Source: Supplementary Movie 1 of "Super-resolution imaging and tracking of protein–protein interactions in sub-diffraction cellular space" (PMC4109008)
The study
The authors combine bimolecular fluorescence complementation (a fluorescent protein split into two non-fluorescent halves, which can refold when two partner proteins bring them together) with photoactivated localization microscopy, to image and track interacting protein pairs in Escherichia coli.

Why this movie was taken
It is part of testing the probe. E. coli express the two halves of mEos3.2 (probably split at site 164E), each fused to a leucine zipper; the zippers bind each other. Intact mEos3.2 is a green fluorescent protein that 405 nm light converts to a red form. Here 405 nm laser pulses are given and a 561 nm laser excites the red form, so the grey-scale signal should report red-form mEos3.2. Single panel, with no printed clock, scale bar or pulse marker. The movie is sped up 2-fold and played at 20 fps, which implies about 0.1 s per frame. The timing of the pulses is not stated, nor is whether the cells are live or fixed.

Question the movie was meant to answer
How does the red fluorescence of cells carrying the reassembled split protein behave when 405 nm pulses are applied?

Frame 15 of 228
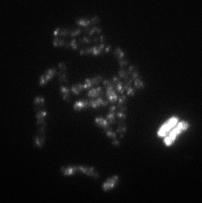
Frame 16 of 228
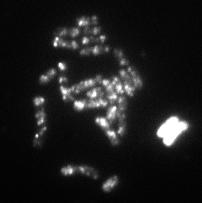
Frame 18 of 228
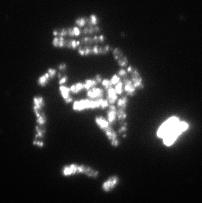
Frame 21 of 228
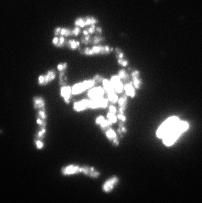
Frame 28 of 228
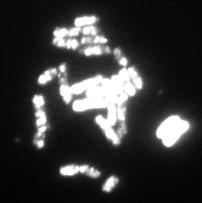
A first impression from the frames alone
The second rise retraces the first at matched times, as if the first round had barely used the switchable pool. Seen: about 3 s after each onset (frames 46-47 and frame 182) the field looks nearly the same. The pack is merged and clipped, the upper group is partly filled, and the long isolated rod is bright but segmented. This follows a first bright phase of about 6 s and a long bleaching tail. The second plateau looks less complete in sparse cells than frames 59-72, but it was also cut shorter. Established: green-to-red conversion is irreversible and red molecules bleach, so a strongly depleted green reserve should give a weaker second rise. Inference: either each round converts only a small part of the green reserve, or much of the bright-phase signal is the same red molecules cycling between dark and emitting states under 405 nm light. A stronger second pulse could mask depletion. The curved and short isolated rods actually saturate earlier the second time, which could mean leftover red molecules.

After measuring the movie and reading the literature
Second violet-light response nearly matches the first
In one movie of bacteria carrying a reassembled colour-switching protein, the second round of violet light raised the red signal about as far as the first by 3 seconds, but faster at the start, so little of the switchable protein seems to have been used up, although its loss was never measured directly.

What the movie cannot settle comes first: the green reserve was never imaged, the violet power is not logged, and there is one movie with two rounds. Cause is therefore inferred.

Split mEos3.2 is made green; 405 nm light turns it red irreversibly, and red molecules bleach. A reserve largely spent in round one should give a weaker round two. The first reader saw the field look alike 3 s into each rise.

That holds at 3 s and not before. In pixels that never clip, the second rise, net of decaying leftover, is 0.995 of the first at about 3 s (95% CI 0.97-1.02), and 94 of 107 blocks lie within 0.8-1.25. But it starts on leftover worth 13% of plateau one and gains 21% more in the first half second, in 88 of 107 blocks and 6 of 7 regions. Its slow part is 13% smaller. Halo light agrees. So it does not retrace.

Does this mean a barely used reserve? Probably, conditionally. If red molecules only form and bleach, the fit finds no depletion and would have detected planted losses. If 405 nm also wakes dark red molecules, the fit improves markedly, prefers low depletion, but tolerates moderate loss: 17% lost per round still fits better than no loss without recycling. An earlier dark-state model showed no such improvement, and these fits stopped at their iteration cap. The reader's two alternatives are thus both alive and may act together; a somewhat stronger second pulse is not excluded either.

Known work makes both ordinary. The paper's tabled rate, 0.0104 per second, converts about 6% in six seconds, though its single-molecule rates run up to 0.16. Red mEos2 has dark states emptied by 405 nm within tenths of a second, on the scale of the fast steps here. In Dendra2, by contrast, dark recovery in weak 405 nm is mainly thermal.

A caution about 'first round': the right-hand pair is faint in Fig. 2c 'before' yet by far the brightest object in frame 1, so it may have been exposed earlier.

The source shows this field once before and once after, and HeLa cells likewise, with no second round. No other movie repeats the test. I score it as a known behaviour in a split protein. Green imaging around equal, logged pulses would decide.

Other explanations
1. Substantial depletion hidden by recycling red molecules (about 0.2). For: faster early start (88 of 107 blocks), weaker slow part (0.87), better fit with a 405-recoverable dark state, published precedent. Against: within that model, fit worsens steadily with depletion. In an earlier, differently built dark-state model recycling gave no gain over a free second-pulse strength (BIC 403 against 393); the two results disagree, and neither optimisation is proven converged. Spot patterns do not favour recycling (gain two against leftover r=0.34, against gain one 0.50), a weak test.
2. Stronger second pulse masking depletion (about 0.12). For: power unlogged, faster start. Against: slow part is weaker; without recycling, depletion plus free strength fits worse (3.4 at 0.07/s). Not tested together with recycling.
3. Recycling of red made before the movie as the main signal (about 0.05). The fits assigned 0% to such a stock, but Fig. 2c leaves prior exposure open.
4. Clipping alone creates the match (about 0.03): it explains the visual sameness of the pack, but unclipped pixels and halo agree.
Caveat on 'first round': in Fig. 2c 'before', the right-hand pair is as faint as its neighbours, while in movie frame 1 it averages 91 against 17. The pair at least may have been exposed earlier, or illuminated differently.

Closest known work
Nearest: PMC3144238 (opened, passages): intact mEos2 converts irreversibly, and its red form has a dark state recovered by 405 nm, off-times 0.37 s (low) and 0.13 s (high power). Same kind of mechanism; differs in single molecules of the intact relative in gel. Left as new: only a two-round ensemble trace of the split mEos3.2.
PMC4109008 (source, opened): same protein, conversion rates, no comparison of rounds.
PMC3520911 (opened, passages): mEos2 in fixed E. coli, same scheme, 405 power raised stepwise as the reserve falls.
PMC7536177 (opened, passages): mEos3.2 blinking with cycles of seconds; cites light-induced recovery of mEos2.
PMC10933604 (opened, passages): mEos4b conversion is biphasic.
PMC6260607 (opened, passages): reversible switching of red mEos2 in reducing buffers.
PMC4051587 (opened, passages): Dendra2; low conversion yield; in weak 405 nm its dark-state recovery is essentially thermal, which goes against 405-driven recycling as a general rule.
PMC4070983 (abstract only): BiFC-PALM with split PAmCherry1.

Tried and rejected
Whole-frame means: clipped. Frames after 211: background steps up 1.2 grey everywhere and stays, probably stray light; left out of the fits. The a check model ranking had too few iterations; the no-recycling case was refitted with planted controls and recycling was added across depletion rates. My earlier statement that large depletion is excluded did not survive a check and is withdrawn. Spot-pattern test: inconclusive, because fixed cell structure dominates. Movies 2 and 4 as repeats: flashes partly field-wide. Dark-state searches mostly returned unrelated papers.

